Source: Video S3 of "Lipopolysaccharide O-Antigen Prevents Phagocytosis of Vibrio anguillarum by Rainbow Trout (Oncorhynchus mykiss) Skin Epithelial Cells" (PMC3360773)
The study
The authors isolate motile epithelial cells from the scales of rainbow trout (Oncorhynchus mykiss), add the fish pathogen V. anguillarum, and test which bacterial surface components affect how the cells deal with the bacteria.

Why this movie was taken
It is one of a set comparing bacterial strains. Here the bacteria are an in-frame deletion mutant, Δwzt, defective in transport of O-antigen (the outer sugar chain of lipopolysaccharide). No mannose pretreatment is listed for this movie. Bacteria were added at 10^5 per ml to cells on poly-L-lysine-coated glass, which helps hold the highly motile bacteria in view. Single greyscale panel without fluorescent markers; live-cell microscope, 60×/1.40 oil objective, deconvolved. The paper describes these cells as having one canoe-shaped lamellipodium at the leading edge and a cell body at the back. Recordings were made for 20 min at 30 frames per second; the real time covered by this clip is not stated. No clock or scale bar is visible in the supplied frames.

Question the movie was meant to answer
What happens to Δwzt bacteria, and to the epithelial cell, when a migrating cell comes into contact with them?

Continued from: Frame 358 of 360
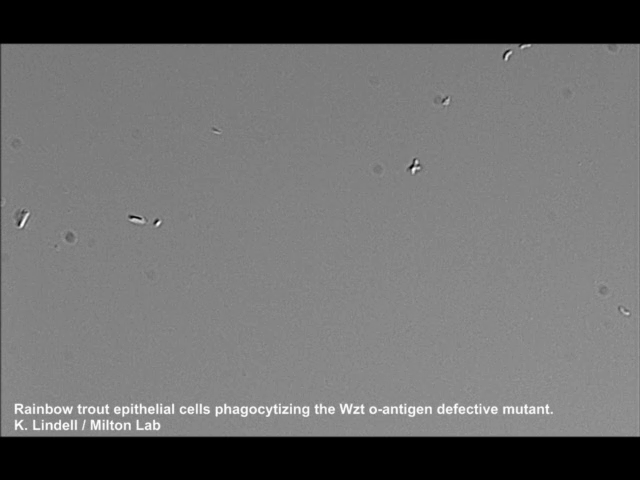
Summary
A trout keratocyte crawls by extending a thin lamellipodium while its taut rear retracts, presumably through actin assembly in front and actomyosin contraction behind. Real time is not given, so I use frame numbers. Between frames 18 and 28 one rod turns against the cell body's front and a second is swept back from the rim; by frame 40 both travel with the cell. Bacteria on the far flank are engaged by frames 55–70, and one is carried forward, drawn back (frames 82–100), then carried on. The central rod (142–150), the near-flank rod (187–203), an oval bacterium (207–232) and a curved rod (250–266) are also drawn rearward over the glass, then move forward near the body. Folding and flattening of the lamellipodium does not stop migration. The far pair resists, then travels along by frame 283. A bacterium-like object is left behind from about frame 289, and the cell has left the field by frame 358. Its track is then largely cleared of the original rods, while those outside it remain.

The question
The movie answers this partly. On contact, Δwzt bacteria are commonly bound, reoriented, drawn inward and carried with the cell, so export of O-antigen is not required for capture. Frames 20–28, 82–100, 142–166 and 187–212 show transport best. Capture is not universal: one rod is left by the near flank (frame 166), an object is shed (frame 328) and another rod is only turned (frames 328–357). The epithelial cell keeps crawling, with folds but no visible collapse. The caption says phagocytosis, and salmon keratocytes can internalise bacteria (PMC12462119), but no closed phagosome is resolved; rods could lie on, under or inside the cell. The cleared track is not evidence of uptake, because cells in the companion wild-type, complemented and mannose movies also clear many bacteria from their paths. In the wild-type movie several rods are instead stopped or pushed at the rim, then vanish abruptly there without visible inward transport. That fits weaker capture of wild type, but with one cell per movie it is only suggestive.

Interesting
1. Six bacteria move rearward, then forward on nearing the cell body (for example frames 20–40, 142–166 and 187–212). This could mark a handover from retrograde actin flow, which carries surface-bound beads rearward in fibroblasts (PMC5299216), to the moving body. I am confident of the reversal, moderately so of the cause. Imaging labelled actin with fluorescent bacteria, with and without actin inhibition, would test it.

2. An object slips out at the rear with a strand still attached (frame 328). Bacterial grip on glass may compete with cell binding, making capture reversible. The loss is clear, and both rods of the far pair travel on, but the object's identity is uncertain. Varying poly-L-lysine density and staining external bacteria with antibody would separate weak binding from failed enclosure.

3. Lamellipodial folds form where bacteria resist movement (frames 203–224), but also where none is visible (frame 130). They may reflect mechanical load, unstable adhesion or attempted wrapping; my confidence is low. Inert beads of matched size, fixed or loose on the glass, with a membrane label in three dimensions, could distinguish these.

